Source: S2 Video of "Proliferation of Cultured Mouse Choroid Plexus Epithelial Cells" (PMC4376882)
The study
The authors culture choroid plexus epithelial cells from postnatal day 4-10 mice and test whether outside stimuli, a scratch wound or the growth factors IGF-1 and EGF, affect their division.

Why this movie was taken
It belongs to the scratch-wound part. Cells from double transgenic Fucci cell-cycle reporter mice were grown to a confluent monolayer, pre-treated with Ara-C to remove dividing non-epithelial cells (cultures about 90-95% epithelial), scratched with a microspatula, washed and given fresh medium. No growth factor is mentioned for this movie. Nuclei are red (mKO2) in G0/G1 and green (mAG1) in S, G2 and M; nuclei with both look orange and are read as S phase. Single panel, live confocal fluorescence, 10X objective; the scratch borders are not drawn. Images were taken every 15 or 20 min; the printed clock runs from 0 to about 24 h 15 min. Scale bar 100 µm.

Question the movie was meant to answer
After a scratch, do the cells' positions and cell-cycle reporter colours change, and if so where and when?

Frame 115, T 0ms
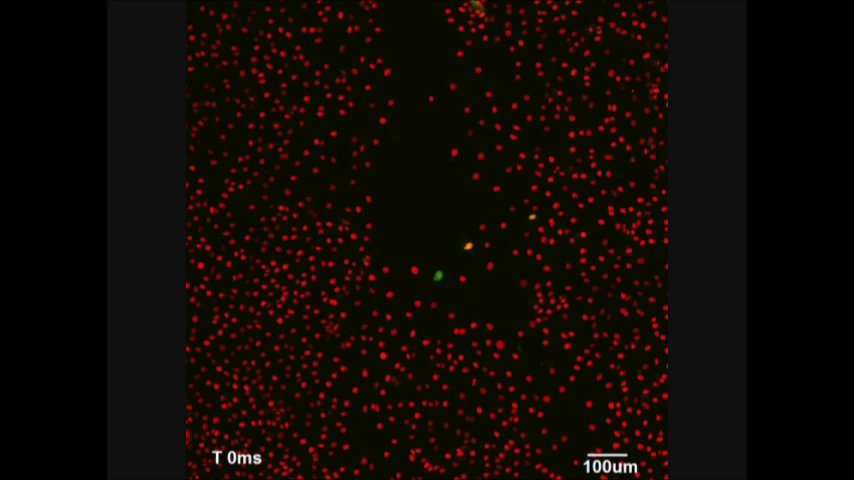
The choroid plexus epithelium is a single cell layer that, in the brain, secretes cerebrospinal fluid and, through its tight junctions, forms the blood-CSF barrier. Its mature cells rarely divide. The scratch tests whether losing neighbours makes these quiet cells move, re-enter the cell cycle, or both. Fucci reads this nucleus by nucleus: mKO2 is fused to a Cdt1 fragment that accumulates in G0/G1 and is degraded as S phase begins, while mAG1 is fused to a geminin fragment that APC/C destroys in G1, so it builds up only from S through M.

At the start the sheet is almost entirely in G0/G1, with hundreds of mKO2 nuclei. Which reporter is on does not separate resting G0 cells from cycling G1 cells, although in mouse immune cells G0 nuclei carry more Cdt1 reporter (PMC3774768). The wound is a nucleus-free gap with dense epithelium along one side and more scattered nuclei along the other and at its lower end. Those scattered cells may be survivors of the scrape or early migrants. Only nuclei are labelled, so cell bodies could already extend into the gap.

One clear mAG1-only cell (S/G2/M) and two double-positive cells (S phase by the study's key) lie in the sparse region beside the gap. One frame cannot show that wounding triggered them; they may have been cycling already, or be residual non-epithelial cells.

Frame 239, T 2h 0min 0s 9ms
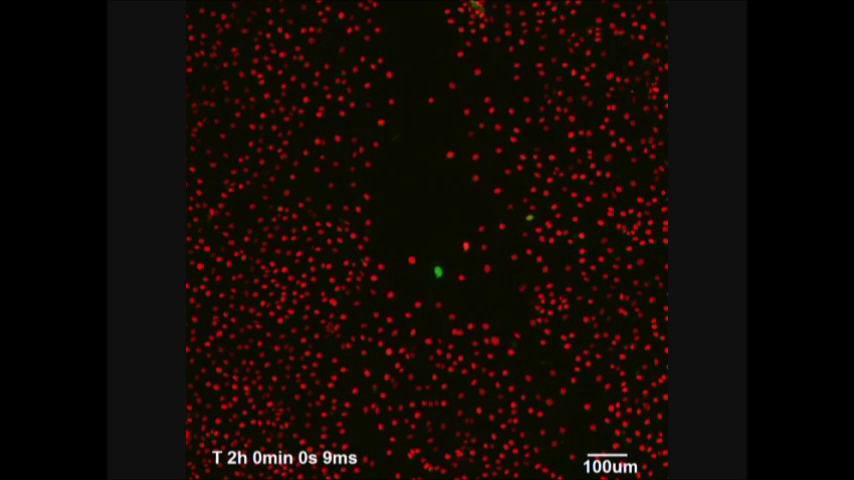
Over the first two hours the epithelium begins to shift at the wound margin, but wounding has not yet brought a visible wave of S-phase entry. A few G0/G1 cells at the gap's sparse lower and side margins edge inward, the clearest by roughly 25 µm, while the dense margin opposite barely moves and the gap stays open. These cells move with mKO2 still on, so early migration does not require S phase. Spreading or crawling into free space is the probable cause.

The three marked cells diverge. The mAG1-only cell brightens without dividing, consistent with geminin reporter accumulating through S/G2. The double-positive cell farther from the gap loses mKO2 while keeping mAG1, as expected when Cdt1 reporter is degraded during S phase. The other instead loses most of its mAG1 while its mKO2 stays among the brightest in the field, so it is not following normal S phase. Leftover geminin reporter after mitosis is an awkward explanation too, because this form of Fucci labels early G1 poorly (PMC13705591). A G1 cell that briefly built geminin reporter and then destroyed it, or overlap with another cell's signal, remains possible. No division was seen here.

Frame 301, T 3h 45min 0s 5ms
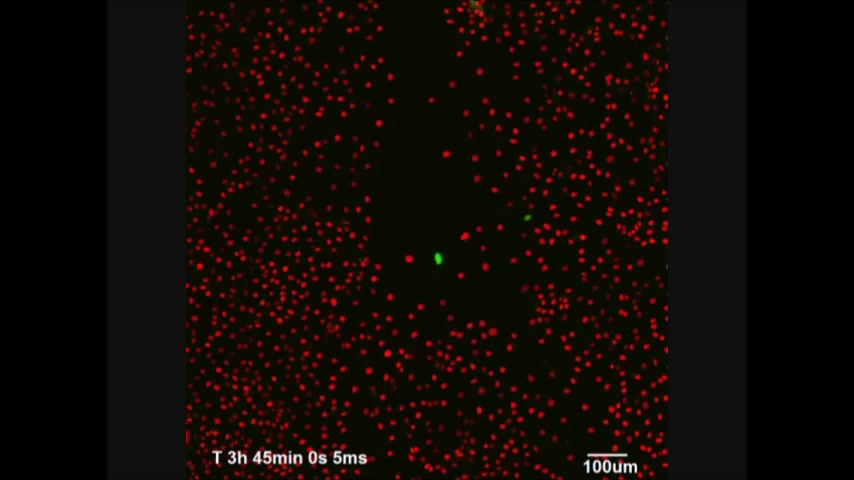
Between 2 h and 3 h 45 min the wound response is still mainly movement, carried by a few cells rather than by an advancing sheet. The bright mAG1 cell in the sparse region travels just over 30 µm up the open gap, and its reporter keeps brightening without division. A cell in S/G2 can therefore migrate too, so movement here is tied to neither cycle state. The nearby former double-positive cell moves about 25 µm the same way and now shows essentially mKO2 alone, so it is in a G1-like state with APC/C active, though how it came to hold mAG1 is unclear. Two G0/G1 cells at the gap's lower margin also advance roughly 15-25 µm.

The third marked cell barely moves but keeps losing mKO2, down to about half its 2 h level at steady mAG1, as expected for progress through S phase. Most margin nuclei shift 10 µm or less, and no clear new mAG1 cell appears among them. That is unsurprising: in other cultured cells, leaving G0 for S phase usually takes many hours. These marked cells were probably cycling already.

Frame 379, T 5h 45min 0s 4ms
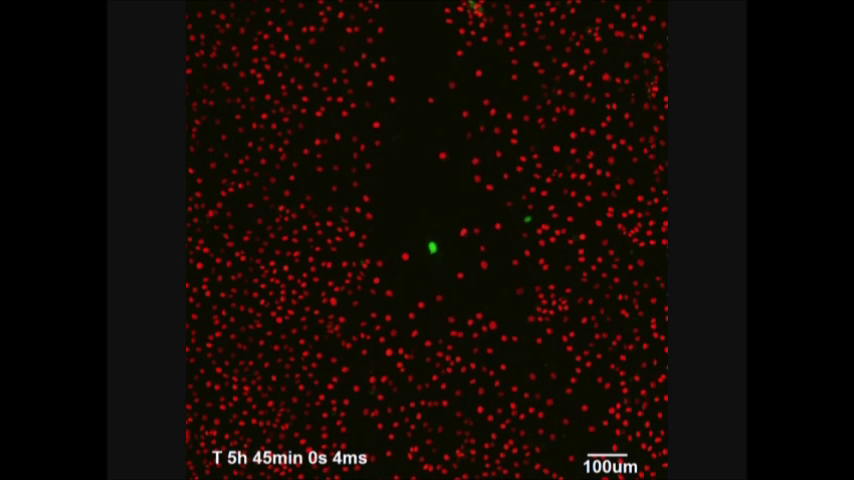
The gap stays open, but the G0/G1 cells at its lower end are now starting to move together. Five of the eleven tracked nuclei bordering the empty pocket there advance roughly 15-25 µm in nearly the same direction, up into the free space. That common heading suggests a loosely coordinated local front, whereas along the two sides of the wound most cells shift less than 10 µm. All of them keep mKO2 alone, so this repair is by migration of non-replicating cells.

The bright mAG1 cell travels another 30 µm or so, about 15 µm/h, close to its earlier pace. It still heads mainly along the wound but now also drifts about 14 µm across it toward the dense side, as a freely crawling cell would. The former double-positive cell just ahead of it slows to roughly 10 µm.

The dimmer mAG1 cell at the sparse margin finishes losing mKO2 by about 5 h, so its Cdt1 reporter is cleared. Neither mAG1 cell divides, and both are probably still in S or G2. Faint mAG1 specks at the opposite margin are too weak to count as S-phase entry. If wounding does recruit G0 cells, nearly six hours has not been enough to show it here.

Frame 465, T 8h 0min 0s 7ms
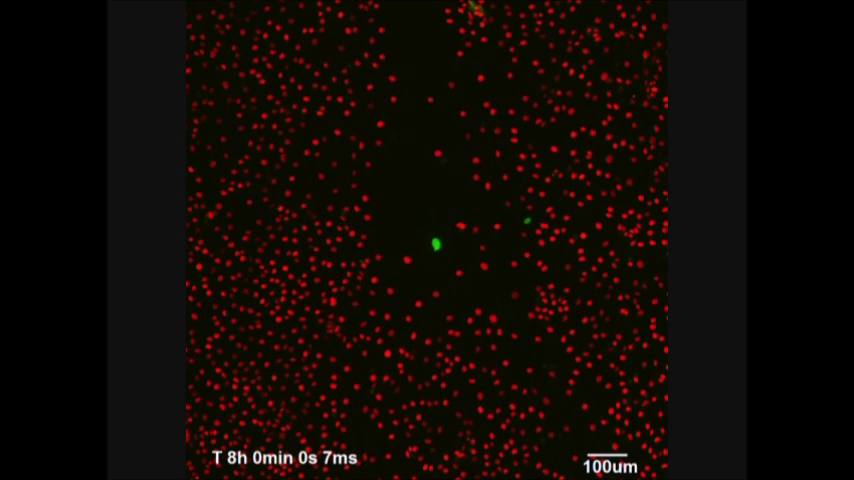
The S/G2 cell's migration slows, while a handful of G0/G1 cells keep crawling up into the gap. The bright mAG1 cell ends only 10-15 µm away, turning slightly back toward the sparse side, and makes most of that move early before nearly stalling. Its average of about 5 µm/h is well below its earlier 15 µm/h, so its migration comes in bouts rather than as a steady drive across the gap. The former double-positive cell, two or three mKO2 cells at the lower end and one at the dense margin each move about 15-18 µm, nearly all in the same direction along the wound. The rest of the margins hold, so this is a few persistent cells and not yet a sheet.

Both mAG1 cells keep geminin reporter and neither divides. After eight hours, the bright cell could simply be in a normal S/G2, which lasts many hours in other mammalian cells, but delay from leftover Ara-C damage is also possible. One isolated mKO2 nucleus at the lower end picks up a trace of mAG1 from about 7 h 30 min, still too faint to call S-phase entry.

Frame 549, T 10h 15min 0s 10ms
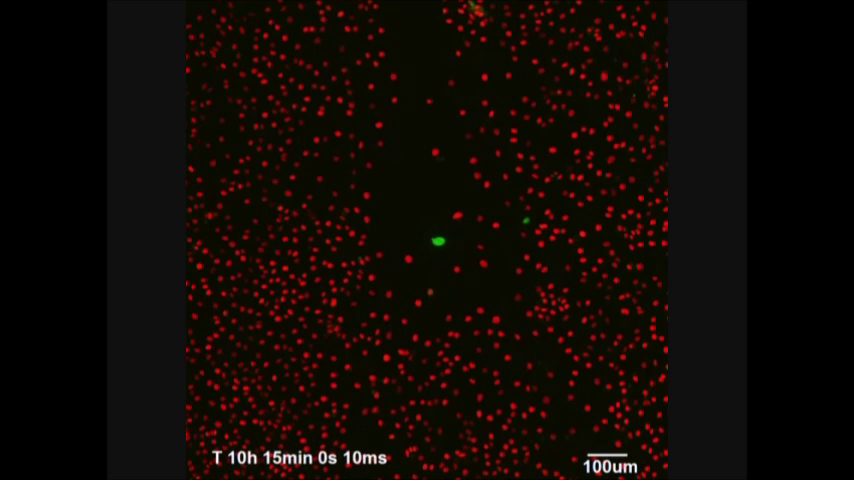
The wounded epithelium now shows its first convincing entry into S phase during the recording, in a single cell at the sparse lower end of the gap. Its nucleus, mKO2 with only a trace of mAG1 at 8 h, gains mAG1 unmistakably by about 8 h 45 min and is clearly double-positive by 10 h 15 min, with mKO2 still nearly unchanged. The steady rise fits APC/C switching off at the G1/S transition, letting geminin reporter accumulate before the Cdt1 reporter is degraded. The cell shifts only about 15 µm, with no neighbour close enough to explain the double signal by overlap. Lost contact inhibition could have triggered this, but one cell cannot distinguish that from a G1 cell already cycling.

The bright mAG1 cell stays within about 10 µm while its elongated nucleus turns roughly a quarter-turn, probably as the cell repolarizes. The former double-positive cell, now mKO2 alone, moves about 25 µm, mainly along the wound, and another isolated mKO2 cell near it moves nearly 30 µm the same way, but the margins hold. Neither established mAG1 cell divides.

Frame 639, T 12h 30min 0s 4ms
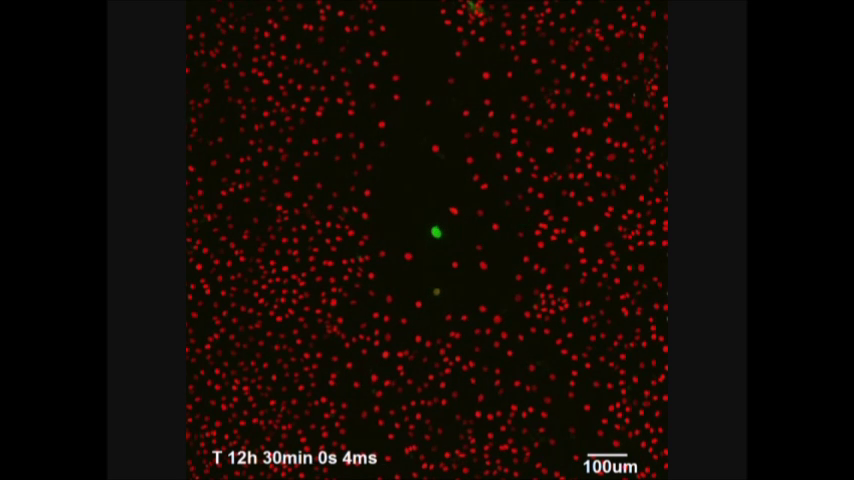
The dimmer mAG1 cell at the sparse margin appears to lose its nuclear boundary in this interval, the first sign of a possible mitosis in the recording. It keeps a compact nuclear signal until 11 h 45 min. At 12 h and 12 h 15 min the reporter fills a patch about twice as wide, roughly 28 against 14 µm, that still holds about two thirds of the signal, and by 12 h 30 min it is gone. Spreading followed by sudden loss fits nuclear envelope breakdown releasing the geminin reporter into the cell, then APC/C destroying it. With only nuclei labelled, neither rounding nor daughters can be seen, and nuclear rupture in a dying cell would look similar. The number of mKO2 nuclei that later return there would be the test.

The cell that recently entered S phase keeps losing mKO2 relative to mAG1 and shifts about 15 µm, supporting real S-phase progress. The bright mAG1 cell moves roughly 25 µm along the wound as its nucleus turns again, still undivided. The margins hold, and no other G0/G1 cell clearly gains mAG1, so cell-cycle entry remains rare.

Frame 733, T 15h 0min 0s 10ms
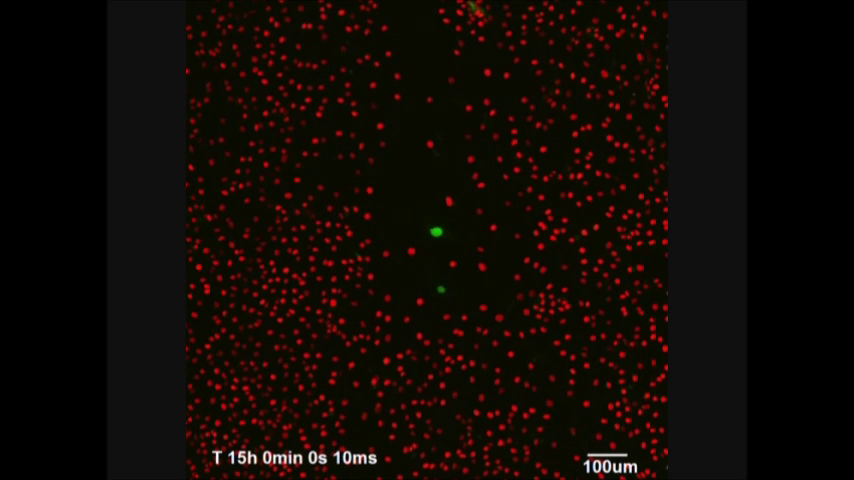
The cell that entered S phase at the wound's lower end completes its reporter switch. It is still double-positive at 13 h, loses mKO2 gradually, and is essentially mAG1-only by 14 h 30 min to 15 h, about 7 h after mAG1 first became detectable. This slow handover fits the known biology of this Cdt1 fragment, which the SCF-Skp2 ubiquitin ligase removes during S phase (PMC10958192). The cell moves only about 10-15 µm meanwhile.

The bright mAG1 cell makes almost no net progress, but its elongated nucleus swings repeatedly, probably as the cell reorients without committing to a direction. Having kept geminin reporter for at least 15 h without dividing, it now looks more likely to be delayed in S/G2, perhaps by Ara-C damage. Its large nucleus could also reflect extra DNA.

The former double-positive cell, still mKO2 alone, crawls another 25 µm up the gap, so it migrates persistently while its S/G2 neighbour stalls. The margins hold. No mKO2 nucleus, single or paired, has yet appeared where the dimmer mAG1 cell vanished, so its division remains unconfirmed.

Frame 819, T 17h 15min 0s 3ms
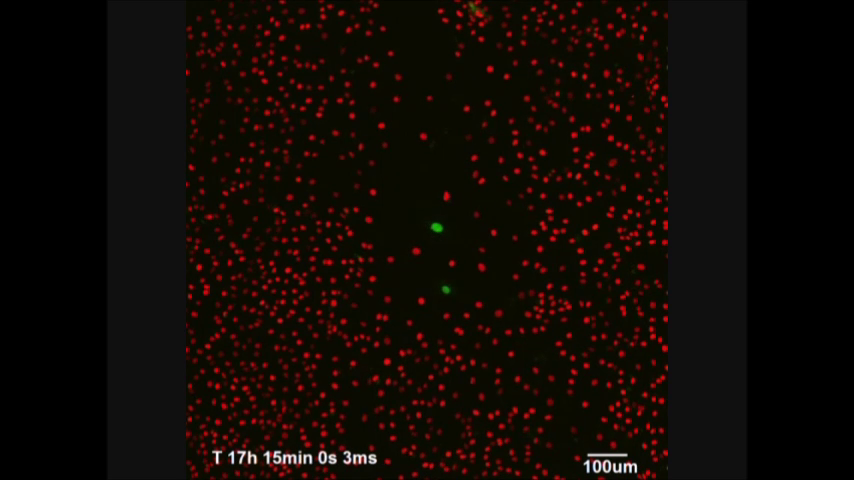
The cell that entered S phase at the wound's lower end keeps building up geminin reporter. Its mAG1 signal brightens gradually while mKO2 stays off, as expected if APC/C remains inactive during late S or G2. It is still a single nucleus about 9.5 h after mAG1 first became detectable, which is not unusually long for S plus G2 in other mammalian cells. It moves only about 12 µm, sideways within the gap.

The bright mAG1 cell again rotates its nucleus but drifts only about 10 µm. Now undivided for over 17 h, it fits a delayed or arrested S/G2 cell better still. Its total mAG1, flat for hours, has just begun to slip, by roughly a tenth. The isolated mKO2 cell farther up the gap moves most, roughly 25 µm, about equally along and across the wound, so a G0/G1 cell is again the more active migrant.

The margins hold and no other nucleus clearly gains mAG1. With still no clear mKO2 nucleus where the dimmer mAG1 cell vanished, whether it completed mitosis stays open.

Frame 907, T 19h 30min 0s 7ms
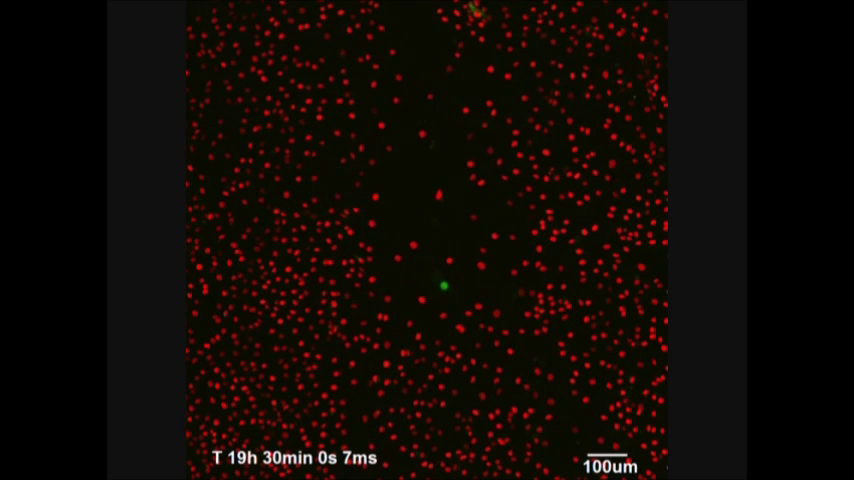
The long-lived bright mAG1 cell loses its geminin reporter without visibly dividing. The signal is down by about a quarter at 17 h 45 min and by half at 18 h 15 min, falls to a tenth by 19 h and is gone by 19 h 30 min. Throughout the fade it remains one compact, irregular nucleus, with no spreading or paired daughters.

That fits APC/C-Cdh1 becoming active in interphase and degrading geminin. In other cells, DNA damage in G2 can do this through p53 and p21, producing exit without mitosis, so leftover Ara-C damage is plausible here. Slow leakage from a dying cell remains possible. A single large mKO2 nucleus appearing there would support mitotic skipping.

The dimmer cell behaved differently, spreading and then losing its signal within half an hour near 12 h. From about 18 h 30 min a very faint single mKO2 patch begins to emerge at its site, so that cell probably survived and is rebuilding Cdt1 reporter; no second nucleus shows.

The lower cell remains mAG1-positive, with a rounder nucleus and faint signal beside it, but undivided about 12 h after mAG1 onset. The former double-positive cell and a cell from the dense margin each crawl about 20 µm across the gap while the margins hold.

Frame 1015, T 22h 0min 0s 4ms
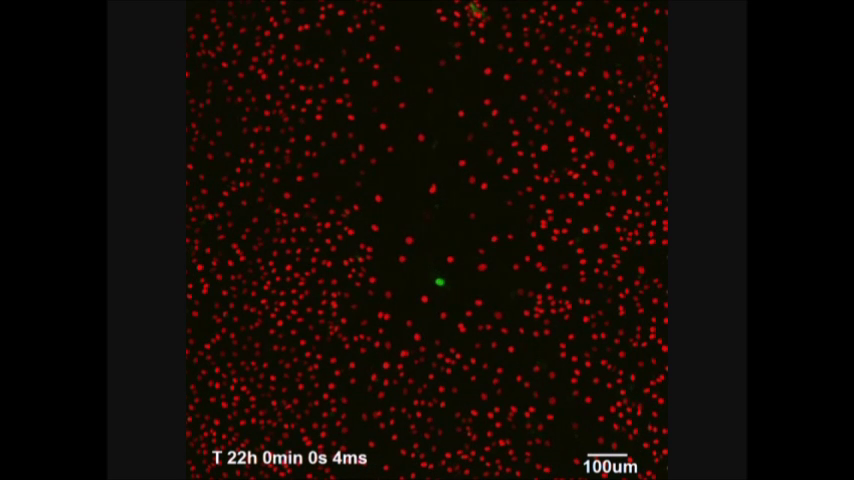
Both cells that lost geminin reporter now seem to be returning to a G1-like state, each as a single nucleus. The clearer case is the dimmer mAG1 cell that vanished near 12 h. At its site a dim, elongated mKO2 nucleus strengthens steadily from 19 h 30 min to 22 h without having moved in from elsewhere, so the cell survived. Two daughters would be expected after a completed division, and only one nucleus is seen. Mitosis that ended without separation is plausible, but a sister that is out of focus or merged with it is not excluded.

The bright cell is less certain. A very faint, broad mKO2 patch, first hinted at by about 20 h 45 min, drifts on along the gap and is easiest to see at 22 h, again without a partner. This tentatively favours APC/C reactivation in interphase, perhaps leaving a tetraploid cell, over death.

The lower cell stays mAG1-positive and undivided, about 14 h after mAG1 onset. Its nucleus changes from round to oval as it drifts about 10 µm, which looks more like interphase crawling than mitotic rounding.

Isolated mKO2 cells move about 15-20 µm, and a few at the sparse margin edge 10-20 µm inward, while the dense margin barely shifts. No other nucleus clearly gains mAG1, so the limited repair still comes from individual G0/G1 cells migrating.

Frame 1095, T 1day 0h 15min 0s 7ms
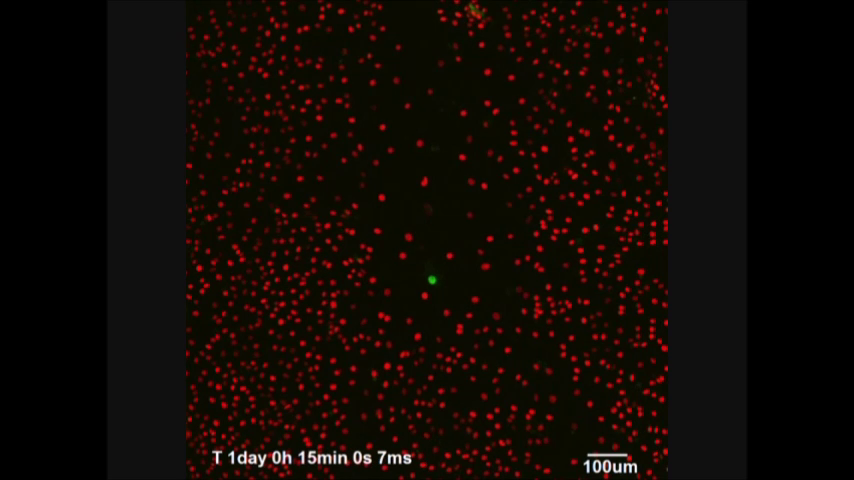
The two cells that lost geminin reporter are now probably both in a G1-like state, and neither shows a sister nucleus. The bright cell's mKO2 patch strengthens into a dim, broad but recognizable single nucleus that crawls on along the gap, which fits Cdt1 reporter rebuilding after APC/C reactivated in interphase and weakens the cell-death explanation. The dimmer cell's single mKO2 nucleus, still at its old site, is brighter and easier to see. A doubled genome would follow in either case if replication had finished, but Fucci does not measure DNA.

The lower cell rounds its nucleus from about 23 h and shifts roughly 20 µm across the gap, still mAG1-positive and undivided over 16 h after onset. Its sharp nuclear signal argues against nuclear envelope breakdown, so late S/G2 or a delay remains likely.

The former double-positive cell crawls about 25 µm more and has now covered roughly 190 µm net, diagonally across the gap, by far the farthest of any tracked nucleus. Over 24 h the nuclei inside the original gap rise from about 4 to 15 while both side margins advance only some 8 µm. This wound therefore shows patchy single-cell migration, one clear S-phase entry and no confirmed division. Without an unwounded control, the scratch cannot be credited with that entry.

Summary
The choroid plexus epithelium is a quiet barrier sheet. Here it answers a scratch mainly by individual migration, with little cell-cycle entry. Nearly all cells keep mKO2 (G0/G1) for 24 h, and about nine in ten tracked nuclei end within 25 µm of where they began. The farthest migrant is a cell that was double-positive at time zero and mKO2-only from about 3 h: it crosses the gap diagonally, roughly 190 µm net. The bright mAG1 cell (S/G2/M) moves about 120 µm along the wound in bouts by 17 h 15 min, and a small group of mKO2 cells advances together at the lower end, mostly between 2 and 8 h. The side margins advance only about 8 µm, so nuclei in the original gap rise from about 4 to 15 and its nucleus-free width falls from about 210 to 130 µm, still open at 24 h 15 min.

One G0/G1 cell clearly enters S phase: it gains mAG1 from about 7 h 30 min to 8 h, loses mKO2 by about 15 h and remains undivided at the end. The dimmer mAG1 cell spreads its signal at 12 h, loses it by 12 h 30 min, and a single mKO2 nucleus returns at its site from about 18 h 30 min. The bright cell fades in place between about 17 h and 19 h 30 min, and a dim single mKO2 nucleus then appears. Both probably returned to a G1-like state. No division is confirmed.

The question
The movie answers partly. Positions clearly change: by 5 h 45 min cells have moved into the gap from its sparse side and lower end, and by 24 h 15 min more nuclei occupy it, while the dense margin largely holds. Reporter state changes in only a few cells, all in or beside the sparse wound region. The clearest is the lower cell, double-positive at 10 h 15 min and 12 h 30 min and mAG1-only by 17 h 15 min. The cells with mAG1 at time zero were probably already cycling. Without an unwounded control or more wounds, the movie cannot show that the scratch caused S-phase entry, or that repair involved proliferation.

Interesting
1. Two mAG1 cells returned to mKO2 with one visible nucleus each, by different routes. The bright cell lost mAG1 slowly over about 2 h inside an intact nucleus, as in mitotic skipping. The dimmer one spread it first, as in nuclear envelope breakdown, then took about 6 h to show mKO2, whereas a cell that rounded up in the study's growth-factor movie was followed by a dim mKO2 nucleus within about an hour. Failed division or a damaged nucleus is plausible, perhaps after Ara-C. Confidence is fairly high that the dimmer cell survived, moderate to low for the rest. Tests: omit Ara-C, label membranes and chromatin, measure DNA content and stain γH2AX and p21.

2. Two cells double-positive at time zero diverged: one kept only mAG1, the other only mKO2. The second stayed very bright in mKO2, while both cells above regained it slowly and dimly, so it was probably not just out of mitosis. It may have started and reversed S-phase commitment, or overlapped another signal. A double-positive nucleus in a still image may therefore not be in S phase. The divergence is certain, its cause is not. Tests: an EdU pulse and tracking from an earlier mitosis.

3. The cycling cells and the most active migrants lay at low density, whereas the dense margin stayed put. Crowding or intact junctions may restrain both behaviours, though residual non-epithelial cells could explain this. Confidence is low, from few cells. Tests: vary density, image YAP, and stain for transthyretin and ZO-1.

